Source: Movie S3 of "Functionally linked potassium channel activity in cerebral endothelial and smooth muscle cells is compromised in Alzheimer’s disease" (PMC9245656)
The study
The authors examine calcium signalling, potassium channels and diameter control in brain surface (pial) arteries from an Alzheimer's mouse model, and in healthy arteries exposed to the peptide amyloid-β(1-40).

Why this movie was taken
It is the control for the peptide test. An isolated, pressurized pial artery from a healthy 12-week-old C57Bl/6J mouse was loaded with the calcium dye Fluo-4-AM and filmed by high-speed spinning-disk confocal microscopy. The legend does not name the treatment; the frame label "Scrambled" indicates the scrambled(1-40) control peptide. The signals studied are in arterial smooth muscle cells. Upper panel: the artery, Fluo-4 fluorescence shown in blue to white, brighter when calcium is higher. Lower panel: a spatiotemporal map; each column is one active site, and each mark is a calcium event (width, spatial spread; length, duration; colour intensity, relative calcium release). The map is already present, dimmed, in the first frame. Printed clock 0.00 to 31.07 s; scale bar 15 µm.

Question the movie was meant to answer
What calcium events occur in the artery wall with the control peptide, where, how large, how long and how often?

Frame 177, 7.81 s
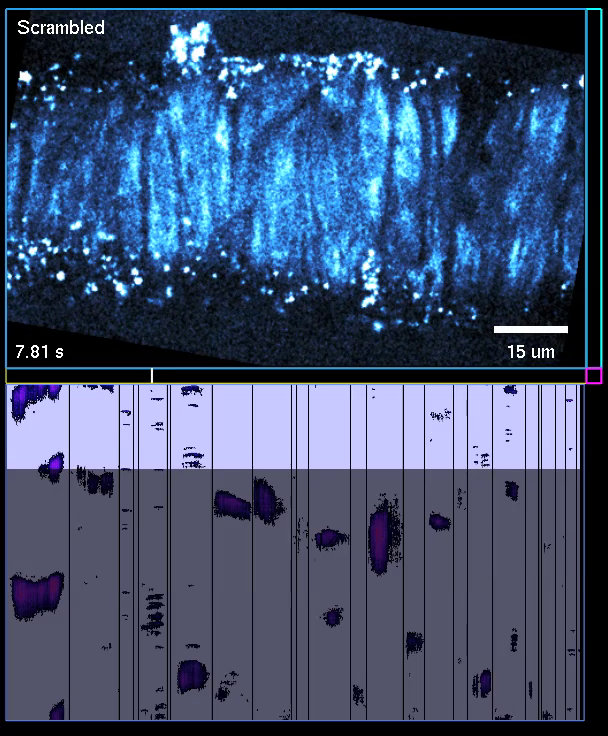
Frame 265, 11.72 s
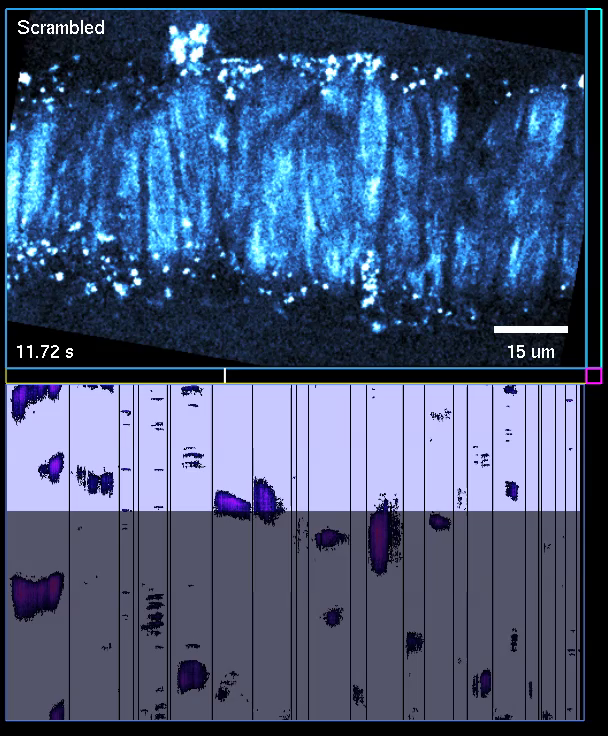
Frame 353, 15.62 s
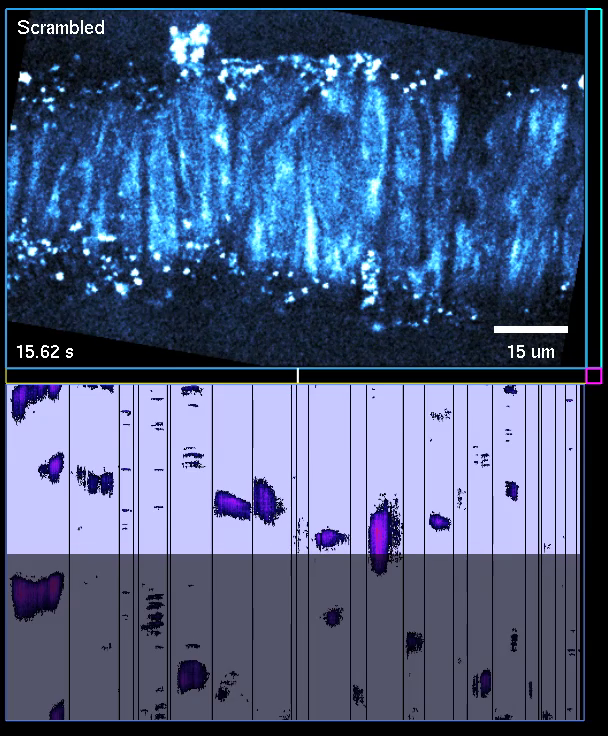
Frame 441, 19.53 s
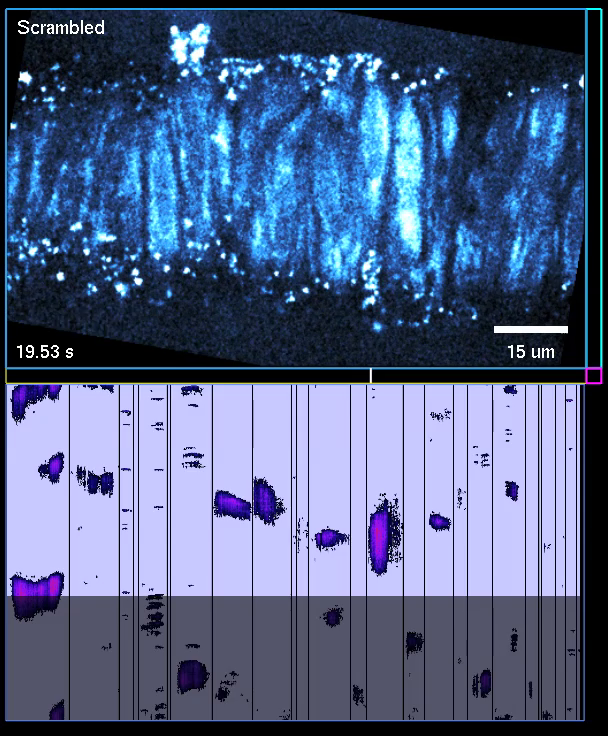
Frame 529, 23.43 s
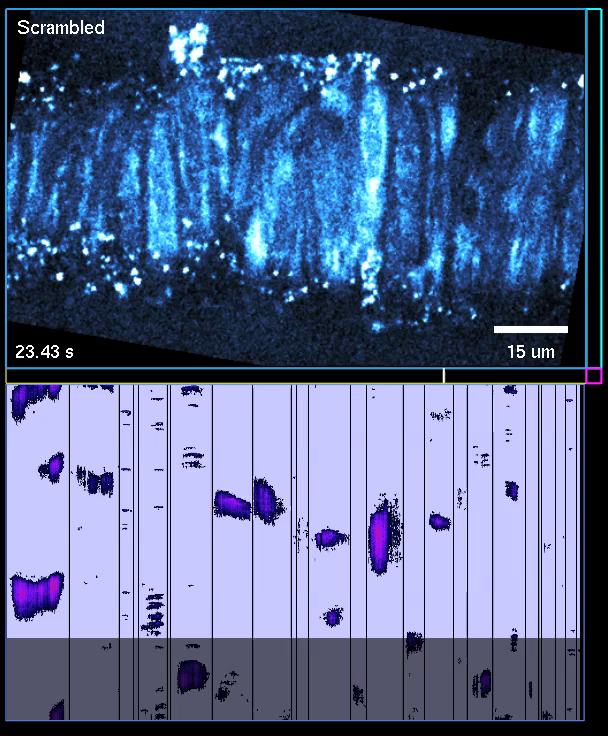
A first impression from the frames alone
One cell shows two modes of calcium spread: very brief, nearly cell-wide flashes, and later a slow travelling wave. Seen: three brief flashes, one covering about 24 µm, appear in the map as marks lasting a small fraction of a second. The same cell later carries a wave at roughly 12 µm/s. Inference: a wave at that speed would need about 2 s to cross 24 µm, so the flashes probably did not spread by the same relay. They could come from near-simultaneous release at many sites, or from brief voltage-dependent calcium entry (a spike-like event). The background contrasts sparks with other signals and does not cover a class that is as brief as a spark but nearly as long as the cell.

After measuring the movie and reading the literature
Brief local calcium releases share wave's starting point
In one artery muscle cell, seven brief calcium flashes, mostly 6-8 µm long at onset rather than cell-wide, lit the same spot from which the cell's one clear slow wave later started, so the flashes may be wave starts that failed to spread; the cause was not tested.

What speaks against the account first. It rests on one cell with one clear wave. No blocker or voltage recording exists, so cause is untested. In 2 of the reader's 3 flashes the lower end of the cell brightens just before the main spot, and I withdraw my earlier statement that each flash starts at one spot. My first choice of flashes was also made at that spot, which was circular.

Smooth muscle cells of arteries make small brief sparks and slow cell-crossing waves. The first reader proposed near-instant, nearly cell-wide flashes as a separate mode beside the wave. The events are real: rises at 5.86, 6.39 and 7.28 s are 15 or more times the frame noise, and a wave follows from 25.5 s. The image is still and neighbours stay nearly level.

They are not uniform cell-wide flashes. In 7 of 7 large events the main spot is 5.7-8.3 µm long in its first frame and then widens and fades. Only 1 of 7 reaches about 30 µm, through a second spot 13 µm away, while the stretch between is weak and late.

I repeated the search along the whole cell without choosing a place. All 7 large flash times have an onset at 10.7-13.8 µm, and the wave's is at 11.6 µm; 6 of 8 strong onsets lie within 1.5 µm of the wave's fitted start, where chance gives about 9% each. The wave's first frame resembles a flash in width and amplitude. Only then do fronts leave at about 9 and 17 µm/s. I infer an eager release site that usually fails to recruit its neighbours, about 65% likely, for this cell only.

It is not a rule. With a mask strict enough to recover the known wave, 3 of 14 waves in this movie start near another onset (1.4 by chance), 9 of 19 in wild-type S1 (4.1), 1 of 6 in APP23 S2 (0.4) and 5 of 12 in amyloid S4 (5.8). An earlier, looser version failed that control. By eye, 1 of 4 S1 sites, 0 of 3 in S2 and 0 of 5 in S4 show the pattern.

The paper plots these marks in Fig. 5A; Fig. 2, Fig. S3 and the Methods do not discuss a shared site. Sparks that seed waves are already reported in intact retinal arterioles (PMC2638024). What is left is a further example, and the near-coincidence of two spots, whose statistics depend on thresholds (p 0.004-0.67; 0.18): a lead only.

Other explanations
1) Voltage-driven spike in this cell: about 12%. For: brevity, near-synchronous foci in 3 of 3 named flashes. Against: focal rises, weak late middle, and only 1 of 7 spans the cell. Untested.
2) Two foci quickly coupled or sharing a trigger: about 12%. Circular-shift p runs from 0.004 to 0.67 with region and threshold chosen after seeing the events; threshold-free p 0.18.
3) Two overlapping cells, explaining the second focus: about 10%, not exclusive. The wave runs continuously through both.
4) Motion, focus or glare from the right neighbour's waves near 0, 7.5 and 24 s: under 3% for the focal onsets; may broaden the late 7.3 s event.
5) Shared start site by coincidence: a random start would fall in the zone about 9% of the time, with only one wave to test.

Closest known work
Nearest: PMC2638024 (opened), intact rat retinal arterioles: waves and oscillations often originate from spark sites, sparks often cross the cell width, and 'frequent-discharge sites' are cited in mesenteric and portal vein cells. Same: brief events at a site preceding a prolonged event. Differs: retinal, far briefer sparks (FDHM 31 ms), drugs tested. Left as new: only the example in a pressurized mouse pial artery, and the uncertain two-focus timing.
PMC13762476 (opened): sparks frequently trigger waves in isolated mouse mesenteric cells.
PMC6169741 (opened): nifedipine-sensitive spikes with TEA and BayK 8644; the voltage rival.
PMC10433456 (opened): same spark and wave definitions.
PMC3170618 and PMC2424173 (opened): not decisive.

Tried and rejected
Uniform cell-wide flash (only 1 of 7 spans the cell, with a weak middle). Motion or global brightness. 'Each flash starts at one spot', which I first wrote: withdrawn, lower end leads in 2 of 3. Shared start site as a general rule: not held, 3 of 14 waves in this movie, S4 no better than chance. Firm coupling of the foci: p 0.004-0.67, 0.18. Automatic count of brief-but-wide objects (main 2, S1 4, S2 2, S4 0) merges the 6.4 and 7.3 s events, a rough screen only. First wave-origin test failed its positive control. Delays under 0.09 s are interpolated.

